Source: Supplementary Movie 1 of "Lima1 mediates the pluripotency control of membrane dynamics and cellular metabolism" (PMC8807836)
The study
The authors examine the expression and function of Lima1 (also called EPLIN), an actin-binding protein associated with adherens junctions, in mouse embryos and in mouse and human pluripotent stem cells. They made Lima1 knockout mouse embryonic stem cells (ESC) with CRISPR/Cas9 and compared them with wild-type ESC.

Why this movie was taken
To look at the behaviour of dissociated ESC at the single-cell level. This file shows the wild-type ESC; a companion movie shows Lima1 knockout ESC. It is a single greyscale panel that looks like transmitted light, with no fluorescent marker; the exact imaging mode and the ESC line used are not stated for this movie. The red clock runs from 0 to 120 sec over 25 frames, so about 5 s per frame. Scale bar 10 µm. No drug treatment is mentioned for this movie.

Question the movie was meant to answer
How does the surface of individual wild-type ESC behave over two minutes: does the cell outline change or form protrusions, in which cells, and how often?

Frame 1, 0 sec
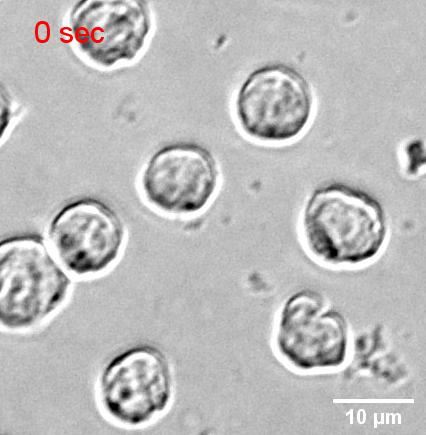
These are wild-type mouse embryonic stem cells separated from their colonies, so each has lost most of the E-cadherin contacts that normally anchor its actin. What shapes such a cell is its cortex, a thin actin-myosin mesh tied to the plasma membrane by linkers such as ezrin. Myosin tension rounds the cell and pressurises the cytoplasm; where the cortex tears or detaches, pressure can push the membrane out as a bleb, which usually retracts once actin and myosin reassemble beneath it. In other cells Lima1 bundles and stabilises actin filaments and associates with junctions through α-catenin. The movie tests how quiet the surface is when Lima1 is present, as the baseline for the knockout.

At the start most cells are nearly round, about 9 µm across with smooth edges, as expected of a tensed cortex with little adhesion. Two neighbours still touch along a short, flattened contact. Two cells stand out: the lowest one on the debris side is split by a deep cleft into two unequal lobes, and the cell above it has a broad peripheral rim around its granular interior. Either could be blebbing, though the cleft could also be a fold or a division furrow. A single frame cannot show whether these shapes are moving; unlabelled contrast shows outlines, not actin.

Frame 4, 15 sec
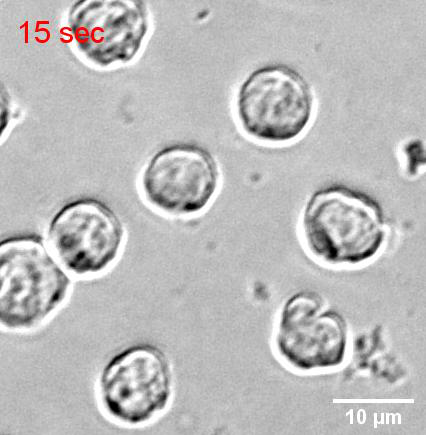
The cell with the broad rim has started a new, very local protrusion, while the other cells keep their outlines. Its edge is intact at 5 s, with a small refractile spot just inside it. By 10 s the dark border is interrupted at that spot, on the side away from the other cells, and a faint, clear bulge already stands about 2 µm outside it; it grows little more by 15 s. Near-complete expansion within one 5 s step, at least 0.4 µm per second, fits pressure-driven blebbing: the membrane probably lost its hold on the cortex there, or the cortex tore, and fluid cytoplasm flowed in ahead of organelles, which would explain the pale contents. Actin polymerisation usually pushes out a protrusion more slowly. Dissociated human embryonic stem cells form blebs in about 8 s (PMC6414319). The gap and very low contrast also leave open a membrane rupture leaking cytoplasm, but the bulge has its own curved outer edge, which favours a membrane-bounded bleb.

The rim itself and the cleft of the two-lobed cell barely move, so neither is a rapidly cycling bleb over this interval. Wild-type surfaces are therefore mostly quiet, but not completely.

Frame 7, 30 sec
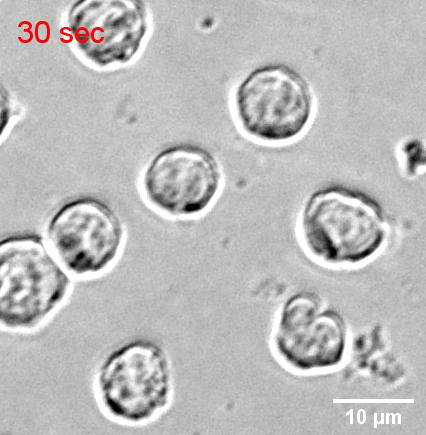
The protrusion on the broad-rimmed cell has stalled: its faint bulge stays at roughly the 2 µm reached by 15 s, with neither clear growth nor retraction, and the dark border is still interrupted at its base. Rapid onset followed by a pause is typical of blebs in other cells, where growth stops as local pressure is relieved and actin begins to rebuild under the bare membrane. That rebuilding is only a guess here. The cell body keeps its size and granular texture, which argues against a large rupture, though a small or resealed leak remains possible.

The isolated cell farthest from it, near the two touching cells, rearranges its granules by 30 s and its outline becomes slightly more uneven, but no discrete bulge forms. Slight rolling or a focus change could explain this as well as cytoplasmic movement. The cleft in the two-lobed cell persists, so its lobes are still not cycling blebs. The remaining cells hold their outlines, consistent with stable, well-attached cortices.

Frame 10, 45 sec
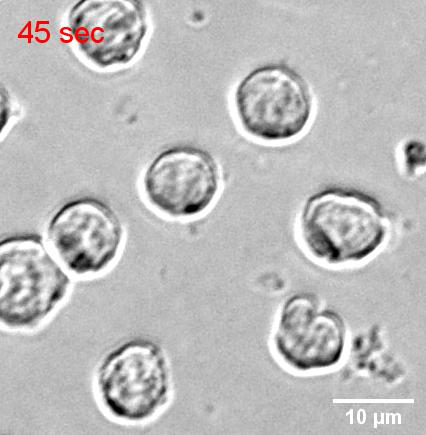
The broad-rimmed cell begins to turn and narrow while its bulge persists; no wild-type cell starts a clear new protrusion. The body rotates by roughly 6° in these 15 s, and its margin beside the bulge flattens, so the cell starts to taper toward that site. Its projected area stays about the same, so this is reshaping or turning, not loss of volume. The bulge has now lasted about 35 s, with the border still interrupted at its base and its outer edge almost in place. Leaked cytoplasm would be expected to spread, so a stalled bleb fits better than an open leak. In other cells, blebs expand for 10–30 s and retract over 1–2 min as actin and myosin rebuild beneath the membrane (PMC4632591), so this pause is not yet unusual.

In the two-lobed cell, the boundary between lobes can be followed further into the body, and the flat, cornered base starts to round off as the cell creeps about 0.1 µm away from the debris. The outer contour of both lobes holds, so its surface is reshaping slowly without blebbing.

The isolated cell near the touching pair still forms no bulge from its uneven edge, which weakens the case that its earlier change was the start of blebbing. Specks beside two round cells are drifting particles, not protrusions.

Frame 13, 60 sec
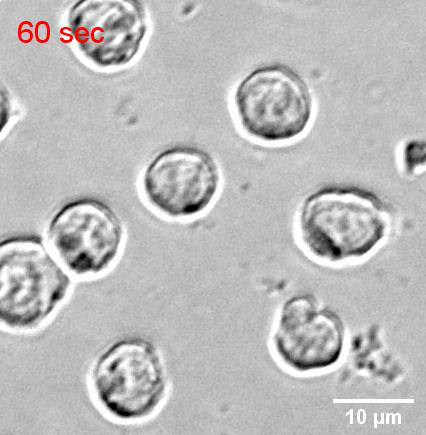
The broad-rimmed cell's bulge now partly withdraws as the body under it turns and tapers. The bulge tip draws in by roughly half a micrometre, and on one flank its faint margin falls back by about 1.5 µm to the body's edge, while the interrupted border shifts about 1 µm around the cell. The body rotates about 5° more and its margin beside the bulge flattens further. Turning would carry the bulge with it and hide one flank, so this could be rocking, the start of retraction as cortex rebuilds under the membrane, or both.

The two-lobed cell redistributes its contents: the boundary between lobes no longer runs deep into the cell, and the larger lobe occupies more of the body. The crest of the smaller lobe and the notch barely move, so the lobe is not retracting; its contents are probably shifting, or the cell is tilting so that one lobe overlaps the other. An inward-cutting division furrow becomes less likely, since the cleft gets shallower rather than deeper.

The isolated cell near the touching pair shifts by about half a micrometre and its granules change pattern, while its neighbours stay put. Whole-cell rolling, expected of a weakly attached cell, explains both. The cell at the top edge has lost a small dent, smoothing its outline slowly. The other cells remain round and smooth.

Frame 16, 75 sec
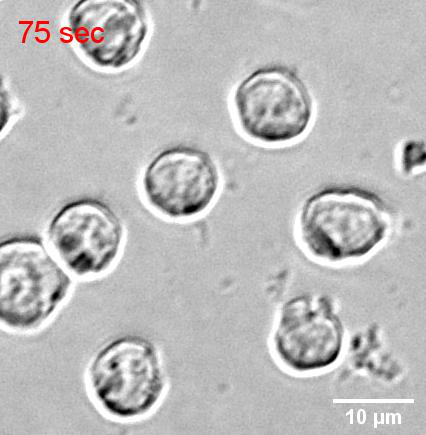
The two-lobed cell now puts out a new protrusion, the second abrupt local event in these wild-type cells. It rises from the larger lobe's shoulder, just across the notch from the smaller lobe: absent at 60 s, about 0.5 µm tall at 65 s and 1.6 µm at 70 s, then nearly level at about 1.7 µm by 75 s. Growth over roughly 10 s followed by arrest fits a bleb, perhaps where cortex beside the old lobe was weak or poorly attached. Blebs also favour concave surface in chemotaxing Dictyostelium (PMC5532237), so the notch itself may matter. The body moves only about 0.1 µm meanwhile, too little for rolling to raise the knob, and stepwise growth from the surface makes passing debris less likely, though a hidden lobe tilting into view is not excluded. The smaller lobe's boundary with the body also fades, so contents may be shifting between lobes.

The broad-rimmed cell stops turning and its bulge stays in its narrowed form, still present over a minute after onset. Dynamic blebs of dissociated human embryonic stem cells retract in about 22 s on average (PMC6414319), so this one is slow by that standard. The isolated cell drifts slightly again, as in rolling, and the other outlines nearly hold.

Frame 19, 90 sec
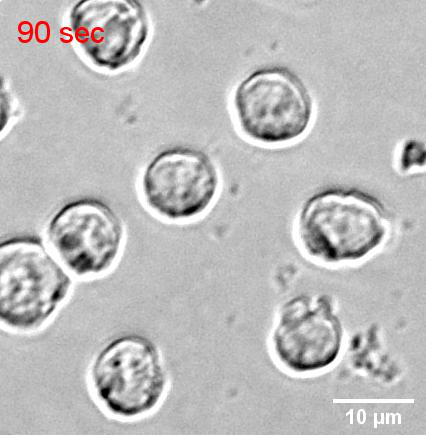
The two-lobed cell holds its new protrusion: the knob beside the notch keeps its height for the whole interval, about 25 s after it appeared, without growing or retracting. That is fast onset then arrest, as in the broad-rimmed cell. It would fit a bleb that stopped expanding once local pressure was relieved, perhaps with actin rebuilding beneath it. In the same cell, the border between the smaller lobe and the body sharpens again, becoming a continuous dark line from the base of the notch by 85–90 s, so contents or tilt had probably shifted there without the lobe itself draining.

The broad-rimmed cell turns back by about 5°, undoing part of its earlier rotation, and the flank of its bulge spreads out again by about 1 µm while the tip stays put. The flank's disappearance was therefore not lasting retraction; rocking of the body probably hid it, though slight refilling of the bleb could also contribute.

The cell at the top edge develops a pale band between its granular interior and its edge by 80–90 s as its lower margin creeps outward. This is slow, without a discrete bulge, and could be cytoplasm pulling away from the edge or the cell turning. The isolated cell's granules rearrange again, as in rolling. No other cell starts a protrusion.

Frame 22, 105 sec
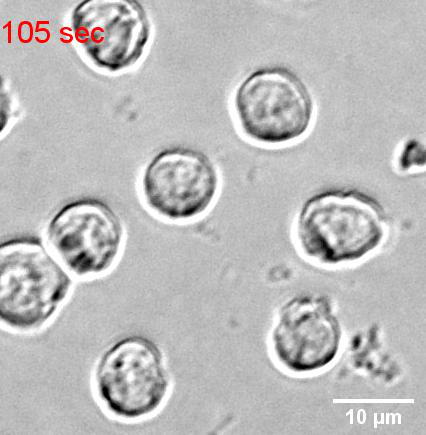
The two-lobed cell changes shape abruptly again, this time in the notch between its smaller lobe and the newer knob. The notch is open at 90–95 s and becomes less distinct at 100 s. By 105 s a strong edge stands across most of it, about 2 µm above the old notch floor, leaving at most a narrow slit beside the knob. The two projections now look like one broad cap with a pale band above a broken dark arc. The cap stands little higher than the projections did, so neither has retracted. Probably the membrane in the notch bulged outward as fluid entered, and the arc may be the old boundary or cortex beneath. The body turns only about 2° over the interval, and the knob's top does not move at the moment of filling, so a tilt that overlaps the lobe and knob is less likely, though tilting toward the viewer cannot be measured here.

The isolated cell near the touching pair reverses and moves back by about 0.4 µm as its granules rearrange, so it is rocking in place. The broad-rimmed cell keeps its faint bulge about 95 s after onset, without further retraction. The top-edge cell's lower margin keeps creeping outward. The other outlines hold, so abrupt surface activity recurs in the same cell and does not spread through the wild-type population.

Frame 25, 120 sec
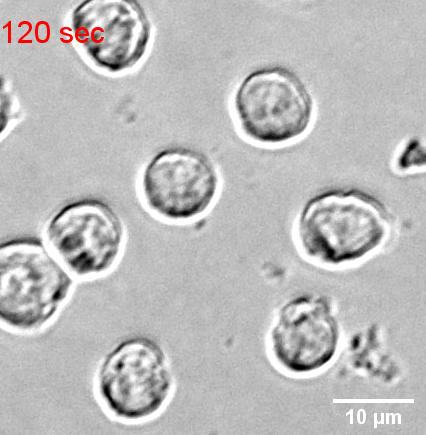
The wild-type surfaces start no clear new protrusion in the last 15 s, and the existing ones hold. The two-lobed cell keeps its broad cap, with the pale band above the dark arc, so the filling of the notch was not a momentary flicker. If this is blebbing, the membrane there has probably stopped expanding without actin and myosin pulling it back. The body keeps turning slowly, by about 3°, so some tilt may still alter how the projections overlap.

The broad-rimmed cell holds its faint bulge about 110 s after onset, with a definite outer edge. Leaked cytoplasm would be expected to disperse over that time, so a stalled, membrane-bounded bleb is the better reading, although a small wound that resealed early cannot be excluded. Slow retraction does not by itself mean healthy blebbing: in human embryonic stem cells, apoptotic blebs form as fast as dynamic ones but retract far more slowly, some not within 6 min (PMC6414319). The isolated cell drifts back a further 0.3 µm or so as its granules rearrange, as in rocking.

Over two minutes, abrupt surface changes appear in only two of the eight or so well-seen cells, once in one and twice in the other. Most cortices therefore look stable, though whether Lima1 provides that stability depends on the knockout comparison.

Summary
A dissociated embryonic stem cell is shaped mainly by its actin-myosin cortex, which tenses and pressurises the cell; membrane linkers and actin cross-linkers keep that surface from bulging. Here most wild-type cells stayed rounded and smooth for 120 s, and the touching pair kept its contact. Two cells behaved differently. The broad-rimmed cell put out a faint, pale bulge of about 2 µm between 5 and 10 s; at 45–60 s the bulge partly withdrew as the body tapered and turned by about 10°, and one flank spread again by 90 s as the body turned partly back. It never fully retracted. The two-lobed cell, already cleft at 0 s, raised a second knob to about 1.7 µm between 60 and 75 s, and the notch beside it filled abruptly at 100–105 s. Fast onset suggests pressure-driven blebs; persistence suggests weak cortical recovery, although tilting or damage could contribute. The two-lobed cell's flat, cornered base also slowly became rounder. The isolated cell drifted about 1 µm one way and largely back, as in rocking.

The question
Wild-type surfaces are mostly quiet. Of about eight well-seen cells, two showed abrupt outline changes: one at 5–10 s in the broad-rimmed cell, and two in the two-lobed cell, at 60–70 s and 100–105 s. That is three events in roughly 16 cell-minutes, with one partial withdrawal but no complete cycle of growth and retraction. Slower changes also occurred: the cell at the top edge lost a small dent by 60 s, and by 90 s showed a pale band beneath its edge. In the companion knockout movie, five of six cells carry several blebs at once throughout, and one is round with only tiny knobs. The contrast fits Lima1 helping to stabilise the cortex, but each movie is a single field, without membrane or actin labels, and neither rescues the protein.

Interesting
First, the bulges form quickly but do not fully retract within 15–110 s of appearing. In human embryonic stem cells, dynamic blebs retract in about 22 s and apoptotic ones in about 64 s or longer (PMC6414319), so these two wild-type cells may be damaged or dying. Persistence is not peculiar to them: a knockout cell's bleb that grew by 15 s still stood at 85 s. I am fairly sure of the persistence and unsure of the cause. Imaging labelled actin, myosin and membrane with a viability dye and a caspase reporter for ten minutes would separate these.

Second, new activity in the two-lobed cell recurs beside its existing notch. Its cortex may be locally weak there, perhaps after a lost contact or a recent division, or concave membrane may detach more easily, as in chemotaxing Dictyostelium (PMC5532237). This is one cell, so confidence is low. Three-dimensional imaging, recording each cell's contacts before dissociation, and ezrin and Lima1 staining could test it.

Third, the broad-rimmed cell tapers toward its bulge by 60 s, while rocking. Cortical tension may be redistributing, or the cell may simply be turning to show a narrower face. The taper is fairly clear, its meaning a guess. Longer three-dimensional tracking, with and without mild myosin inhibition, would show whether the taper depends on contraction.

